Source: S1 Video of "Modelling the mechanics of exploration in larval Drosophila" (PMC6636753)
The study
The authors build a mathematical model of the Drosophila larva's body mechanics, coupled to a simple reflexive neuromuscular system, to study crawling and turning on a flat surface. The model describes only the body midline, in the plane of the substrate, with a simple sliding friction between body and substrate.

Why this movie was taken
It is the only film of a real animal among the supplementary videos, and looks at the body surface during peristalsis, a detail the planar model does not include. One larva was placed on its side on a Sylgard 184 PDMS plate under a dissection microscope and filmed at 45x magnification with an Allied Vision Technologies Marlin F131B camera. Single greyscale view; no marker or treatment is mentioned. Denticle bands are the repeated rough patches on the ventral surface, towards the top left of the frame. Genotype, larval stage, frame interval and scale are not given; there is no printed clock or scale bar. The bright internal structures are not identified.

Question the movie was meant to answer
What, if anything, happens to the denticle bands and the cuticle around them during peristalsis?

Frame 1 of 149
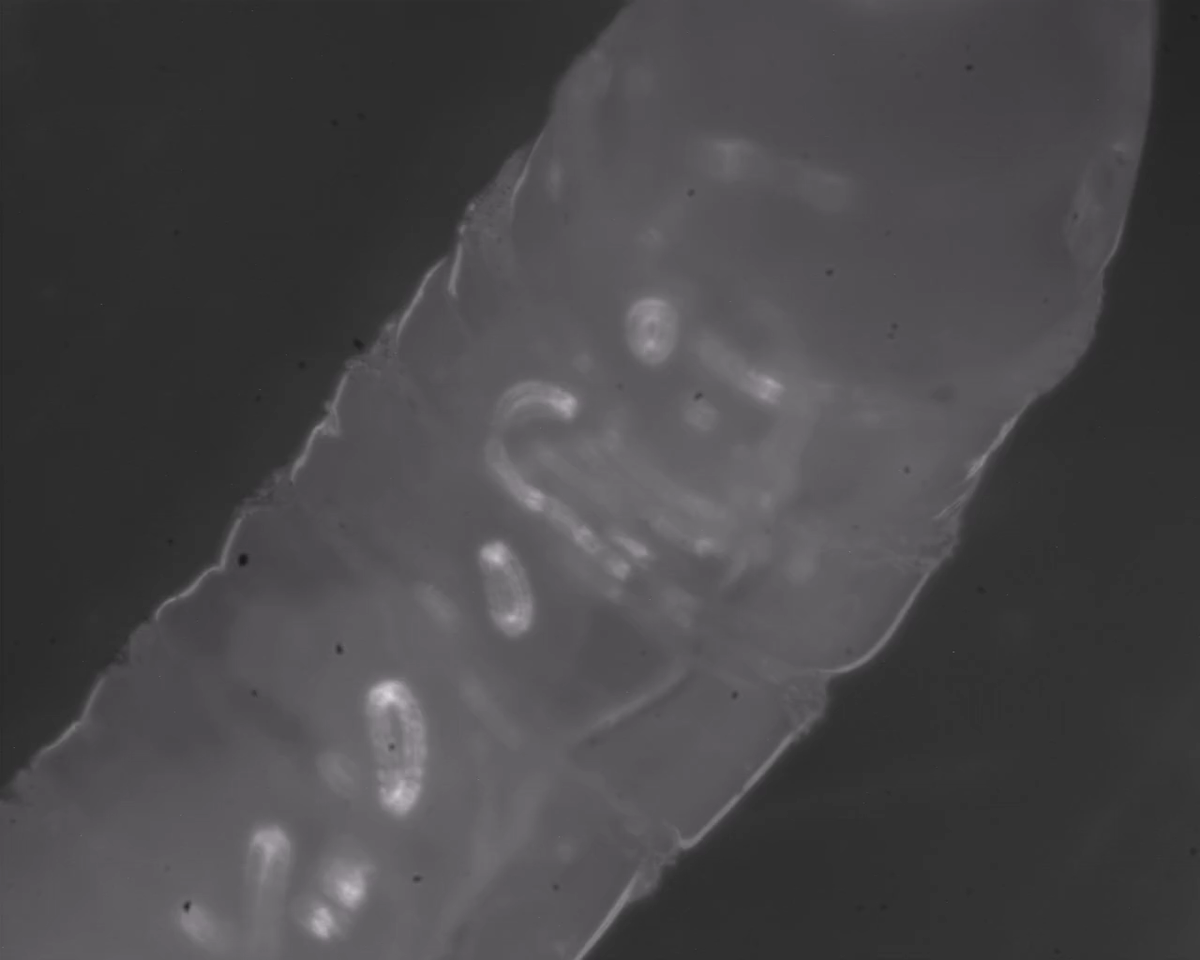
A *Drosophila* larva is a soft, fluid-filled tube. Epidermis secretes its flexible cuticle, segmental muscles attach to that body wall from inside, and haemolymph transmits pressure between segments. In larval crawling generally, motor circuits in the nerve cord activate neighbouring segments in sequence; for forward crawling the wave runs tail to head. Each contracting segment shortens, is carried forward and then re-extends. Denticles, stiff cuticular projections of the ventral epidermis, are thought to help segments grip the ground. A planar model with simple sliding friction leaves out any lifting or folding of this surface, so the side view asks whether the bands and surrounding cuticle move out of plane as a wave passes.

Here the ventral cuticle is already relief-bearing: rough denticle patches alternate with smoother, gently bulging stretches, and small notches and overlaps suggest that slack cuticle is folded beside some bands. The dorsal wall is also creased and puckered at intervals, probably at segment borders. The visible body is slightly broader toward one end, by less than a tenth, though one frame cannot separate contraction from natural shape, or show whether a wave is under way or which way it travels. The bright internal tubes and loops could be gut, tracheae or other organs; their identity is unknown, but their displacement may later report internal movement.

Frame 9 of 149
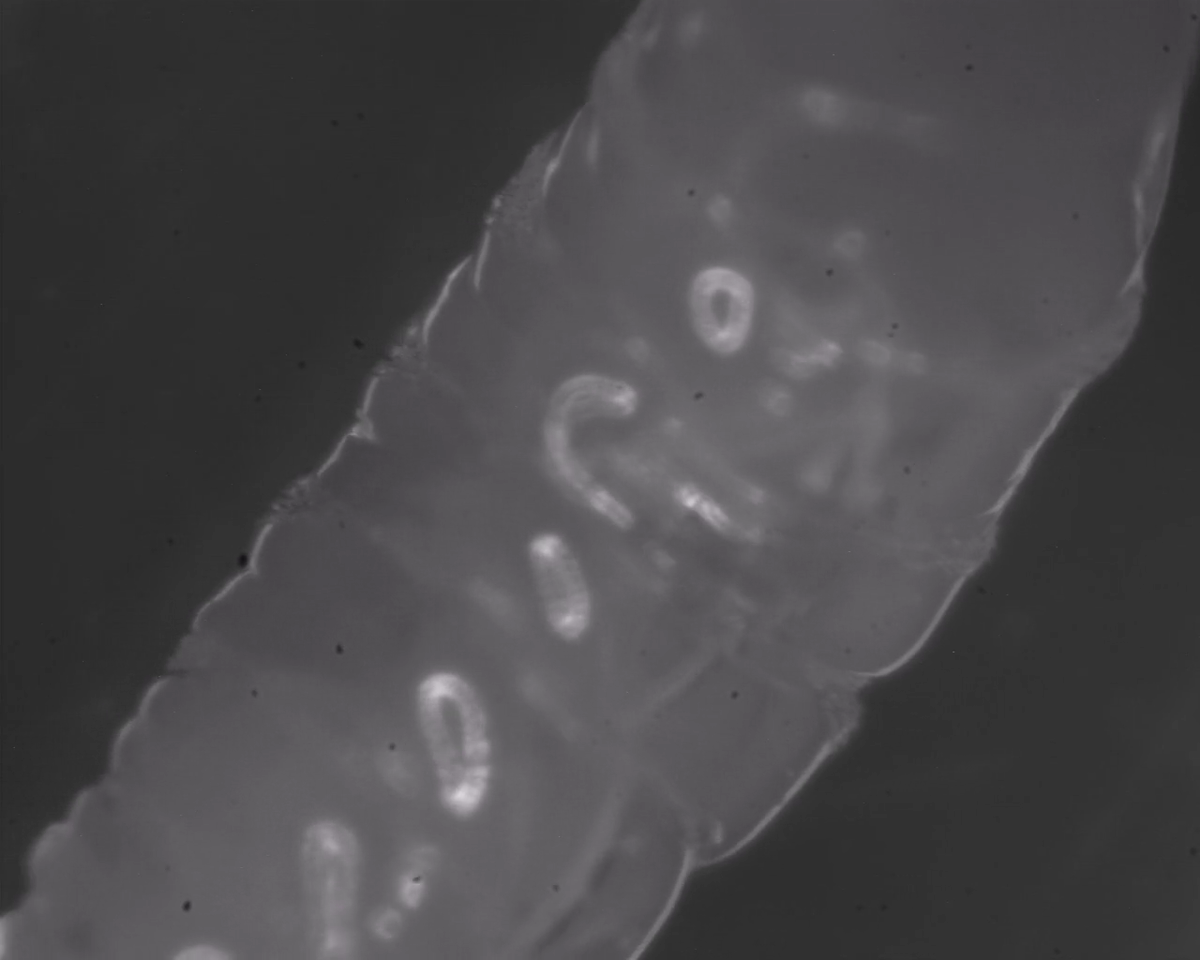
The larva shifts toward its broader end and, even more, dorsally, and its contents advance farther than its skin. After the front alone creeps forward, rear, mid-body and front loops all set off together around frame 5. Over the whole interval the internal tubes advance about a fifth of a segment, roughly three times as far lengthwise as the mid-body denticle bands, while the front dorsal wall advances as far as the tubes. Work on forward-crawling *Drosophila* larvae describes an opening 'piston' phase in which tail and head move together before the contraction wave reaches the segments between (PMC9199175). That would fit here if the broad end leads to the head, though the frame shows neither end.

Segmental muscles are probably shortening toward the narrower end. There the ventral wall has drawn inward, with new rounded bulges and a sharper crease, while on the dorsal side a segment border has deepened and its neighbour bows out. Slack cuticle seems to fold between stiffer regions. The mid-body denticle bands keep their spacing and relief, so they are mostly being carried along so far. The tubes' altered outlines may reflect tilt or focus rather than gut contraction.

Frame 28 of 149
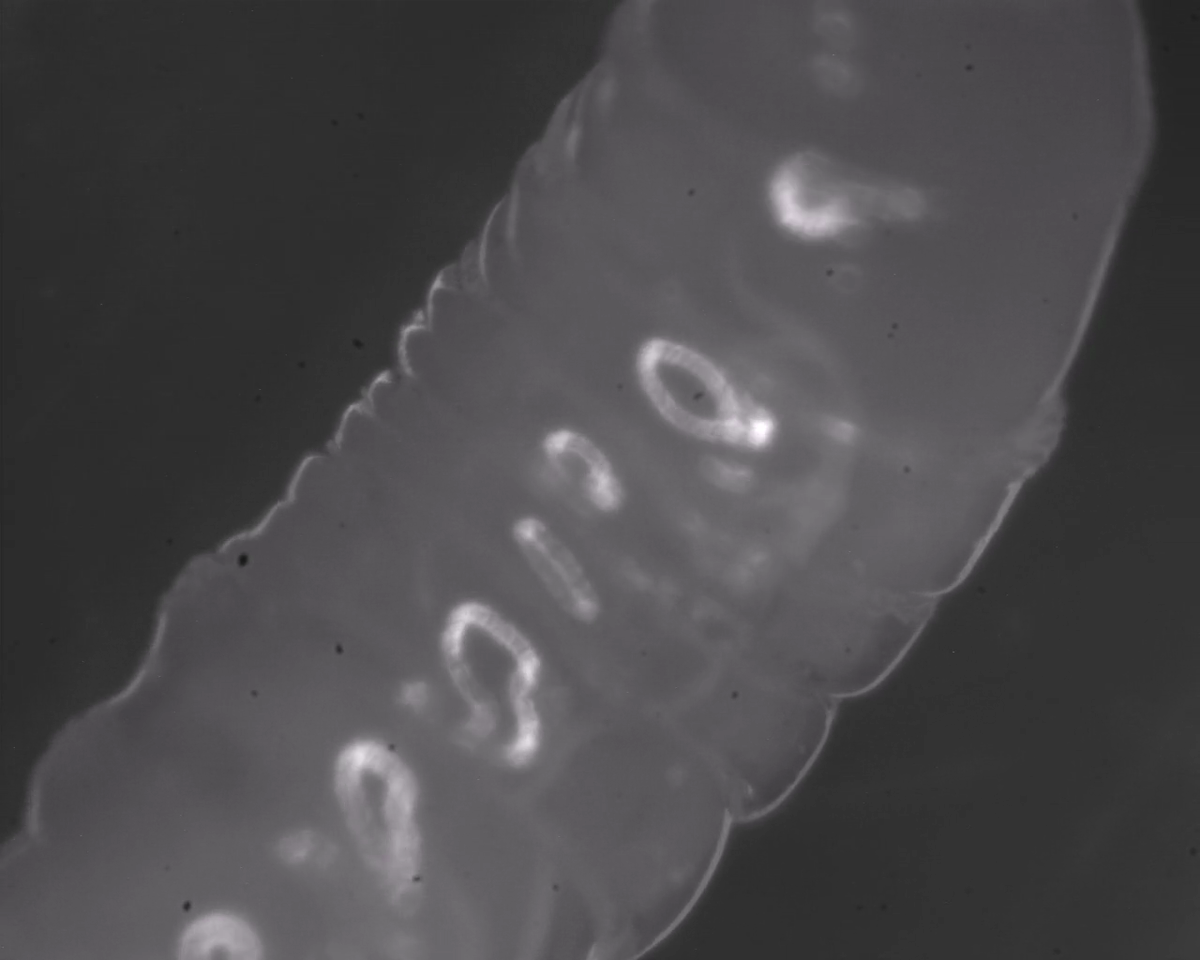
A peristaltic contraction moves from the narrower end into the mid-body, and the ventral cuticle buckles out of plane, tucking the denticle bands away one after another. The smooth stretches beside each band round up into scallops from about frame 13. The rear mid-body band then narrows between two scallops and is a thin cleft by about frame 20; the next band forward stays exposed until about frame 22 and closes by frame 28. The scallops meet over each band, so inward tucking explains the loss of relief better than tilt. The same kind of inversion has been seen in larvae crawling through agarose-lined pipettes, where the rear denticle row slides up to the front row and the band is carried in a pocket (PMC11265794). Dorsal segments also shorten by about a third, as expected if segmental muscles act around the whole circumference.

Behind the contraction, ventral cuticle toward the narrower end opens into longer, smoother arcs late in the interval, suggesting relaxation and re-extension. This order favours a forward wave, if the broader end leads to the head.

The viscera are gathered in too: rear loops advance and stall while front ones, after an initial pause, are drawn back along with the dorsal wall. The earlier piston-like lead therefore does not persist here; the loops mostly crowd together and tilt, probably passively.

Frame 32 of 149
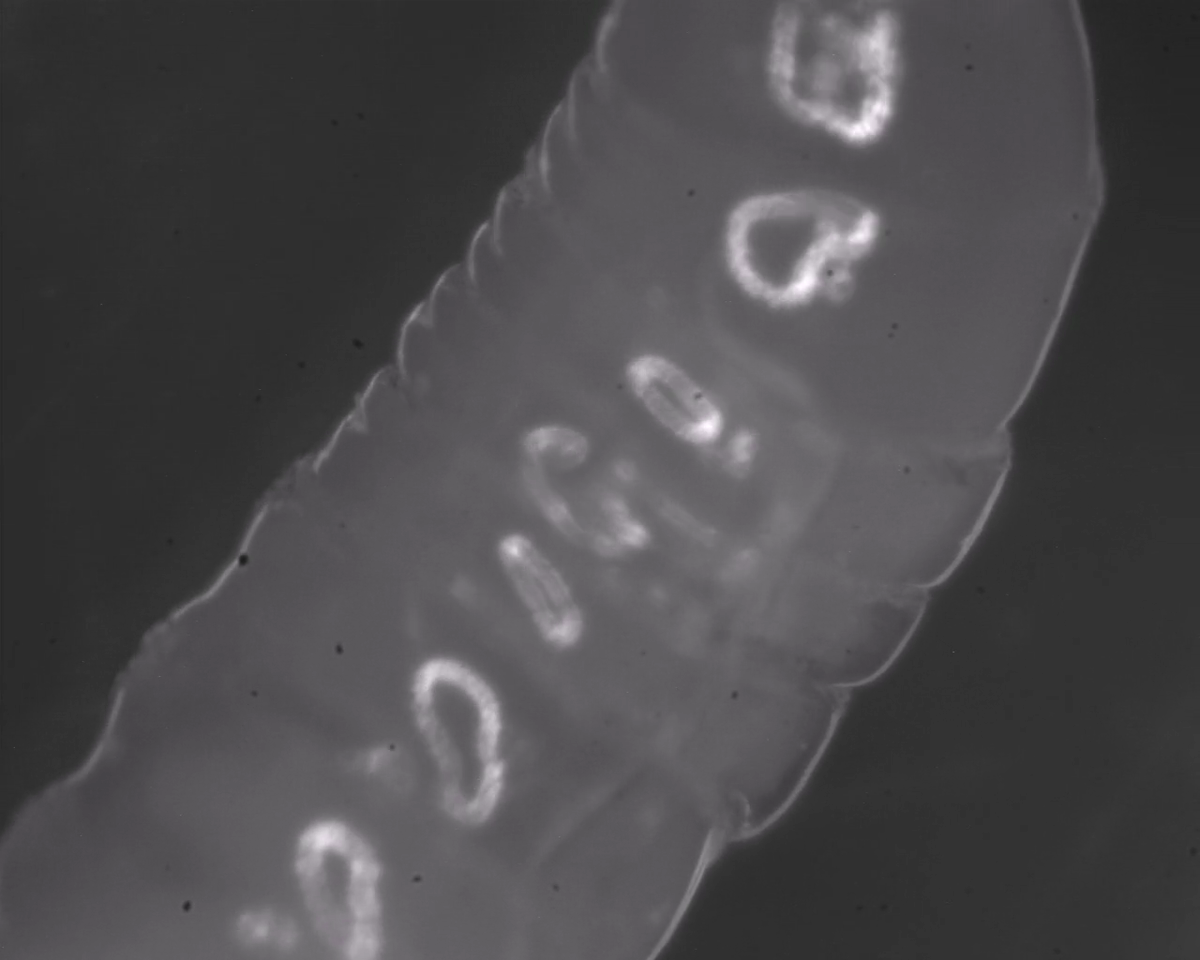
The contraction is moving on toward the broader end, with segments re-extending behind it. Ventral folds nearest that end sharpen into a tight row, while those toward the narrower end open into long, shallow arcs. The dorsal wall agrees: spacing between segment creases shrinks on the leading side and grows on the trailing side. Muscles are probably relaxing there, letting haemolymph pressure and cuticle elasticity spread the folds. A little rough relief returns on the unfolded ventral wall, so some bands were probably only tucked away.

The viscera follow the body wall. Rear loops slide back toward the narrower end and spread out, mid-body loops shift less, and front loops are drawn back toward the contraction. The front dorsal wall also draws inward and back, quickly at first and then slowing. Lying on its side, the larva probably has little denticle grip, so shortening pulls the front backward. Sharper loop outlines suggest tissue tilting into focus rather than gut contraction.

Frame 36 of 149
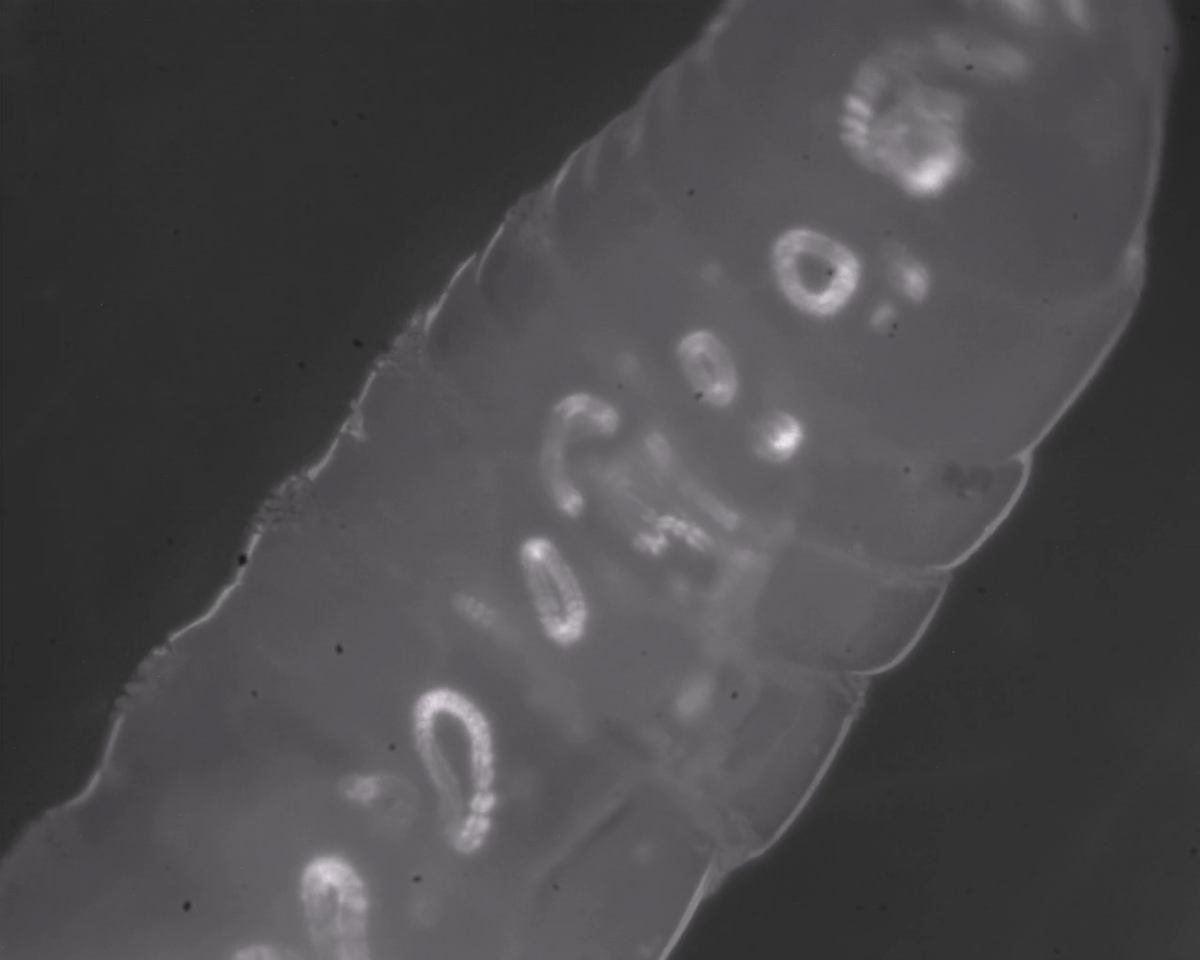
The contraction moves on toward the broader end, and the ventral cuticle behind it unrolls, bringing the denticle bands back to the surface. Rough patches reappear in order, first nearer the narrower end and then further forward, separated by smoother stretches. The next mid-body band, still a cleft at the start, opens by about frame 34 in the place where it had closed. This supports the earlier idea that the bands were tucked into folds; each probably rolls out as local muscles relax and haemolymph pressure stretches the cuticle. The small notch and nub left between these two bands were there before the wave, so they look like a standing fold rather than unfinished unrolling. The ventral folds nearest the broader end also become shallower in profile, though some continue as faint lines across the flank, so a slight body roll may contribute.

On the dorsal side, the leading segments shorten while the creases behind them spread apart slightly. With the ventral wall opening, this swings the front dorsally. The foremost loop is drawn back as a mid-body loop moves forward, crowding the viscera between them, while the rear loops slip backward. The shrinking ring could reflect tilt or focus rather than gut constriction.

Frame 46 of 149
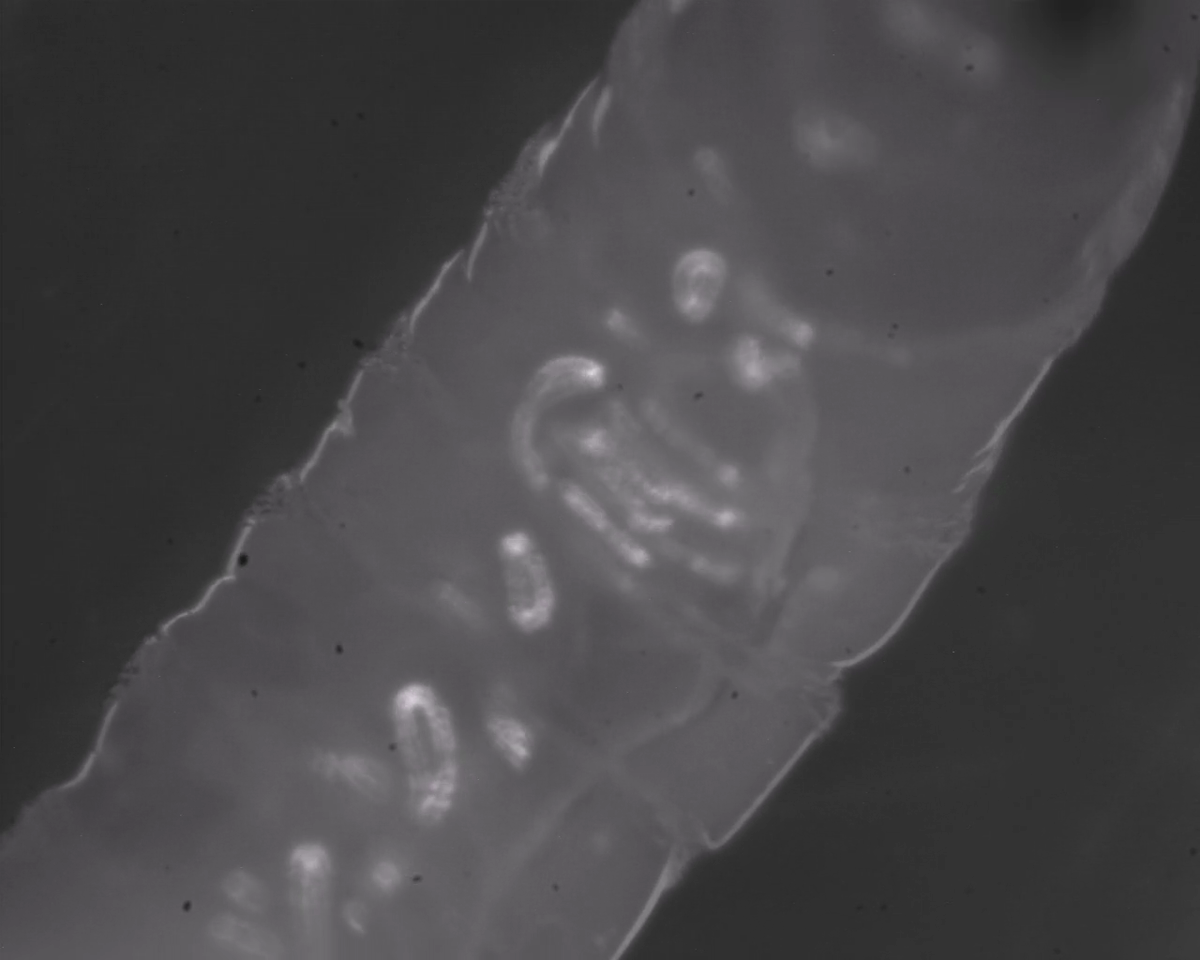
The contraction has largely left this stretch of body, and the dorsal wall now re-extends, catching up with ventral cuticle that opened earlier. Bulging dorsal segments flatten and lengthen by roughly half, mostly early in the interval, and one deep crease becomes a shallow, rough strip. The front swings back ventrally as the two sides even out. Segmental muscles are probably relaxing while haemolymph pressure and stretched cuticle restore length.

Nearest the broader end, ventral folds become fewer and rough denticle relief shows more clearly, though narrow flaps still overhang some borders. Farther back, bands barely move, so their unrolling seems nearly complete there.

The earlier visceral crowding reverses: front loops travel toward the broader end while rear loops nearly hold position, as expected if lengthening body wall pulls the gut or its attachments forward. The foremost ring fades as it moves, probably leaving focus, and the newly visible mid-body tubes probably tilted into focus.

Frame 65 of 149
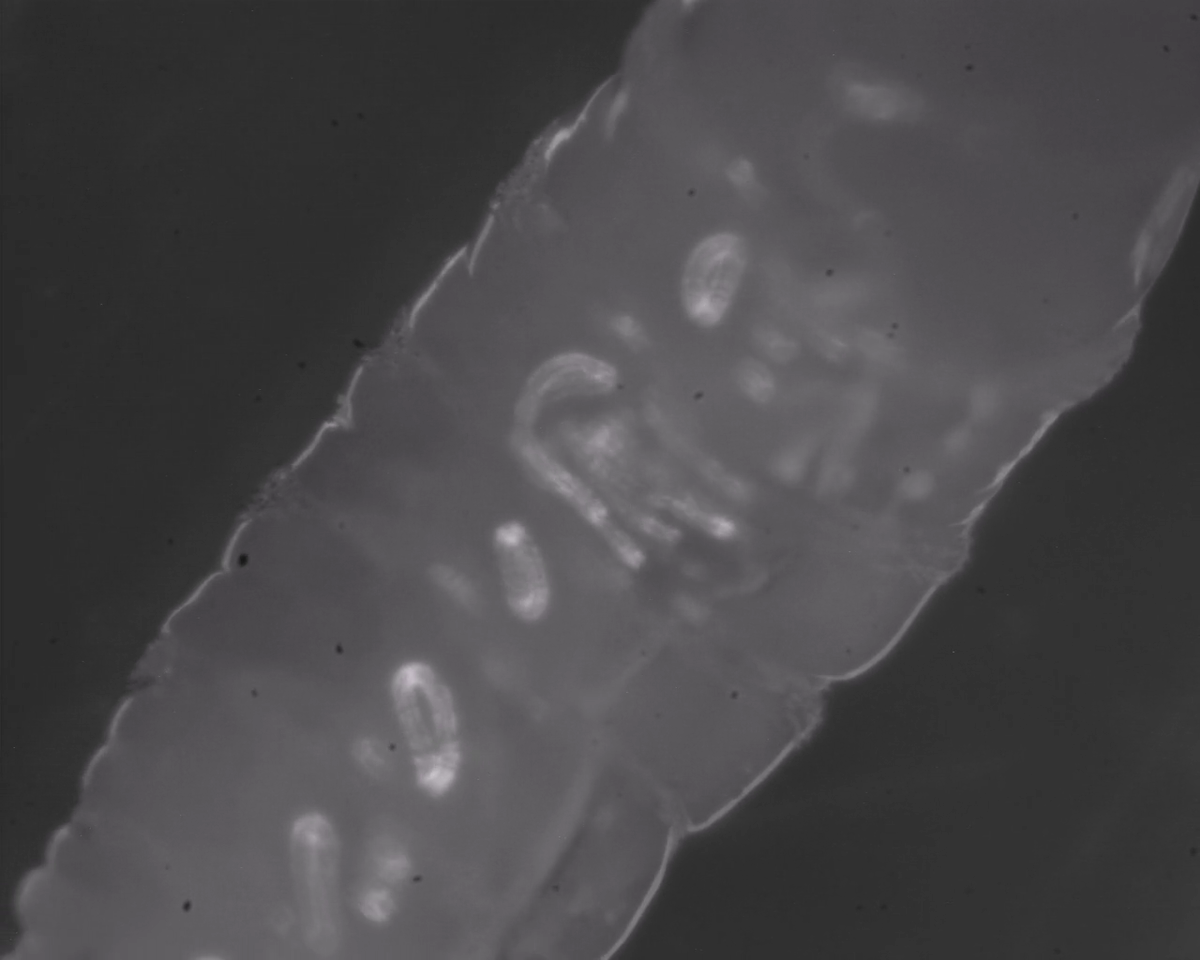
The larva passes from the end of one wave to the start of the next. The mid-body ventral wall stays extended, its denticle bands exposed and nearly unmoved, so their unrolling really was complete. The loops first slip back toward the narrower end, hold still, then advance toward the broader one from about frame 55.

By the end of the interval, the ventral wall nearest the narrower end has drawn inward into short, rounded bulges, as it did early in the previous wave. Rear and mid-body loops advance by similar amounts and the front ring slightly more, about three times as far as the mid-body bands. Segmental muscles toward the narrower end are probably contracting again, sending contents and haemolymph forward along the whole visible body before the wave arrives. This repeats the opening of the first wave and fits another forward wave if the broader end leads to the head.

The front dorsal wall bulges outward around a new notch, perhaps as relaxed segments refill, though a slight roll would look similar. Tubes newly visible beneath it, and the hooked loop that seems to break and rejoin, probably reflect tilt through focus rather than gut contraction.

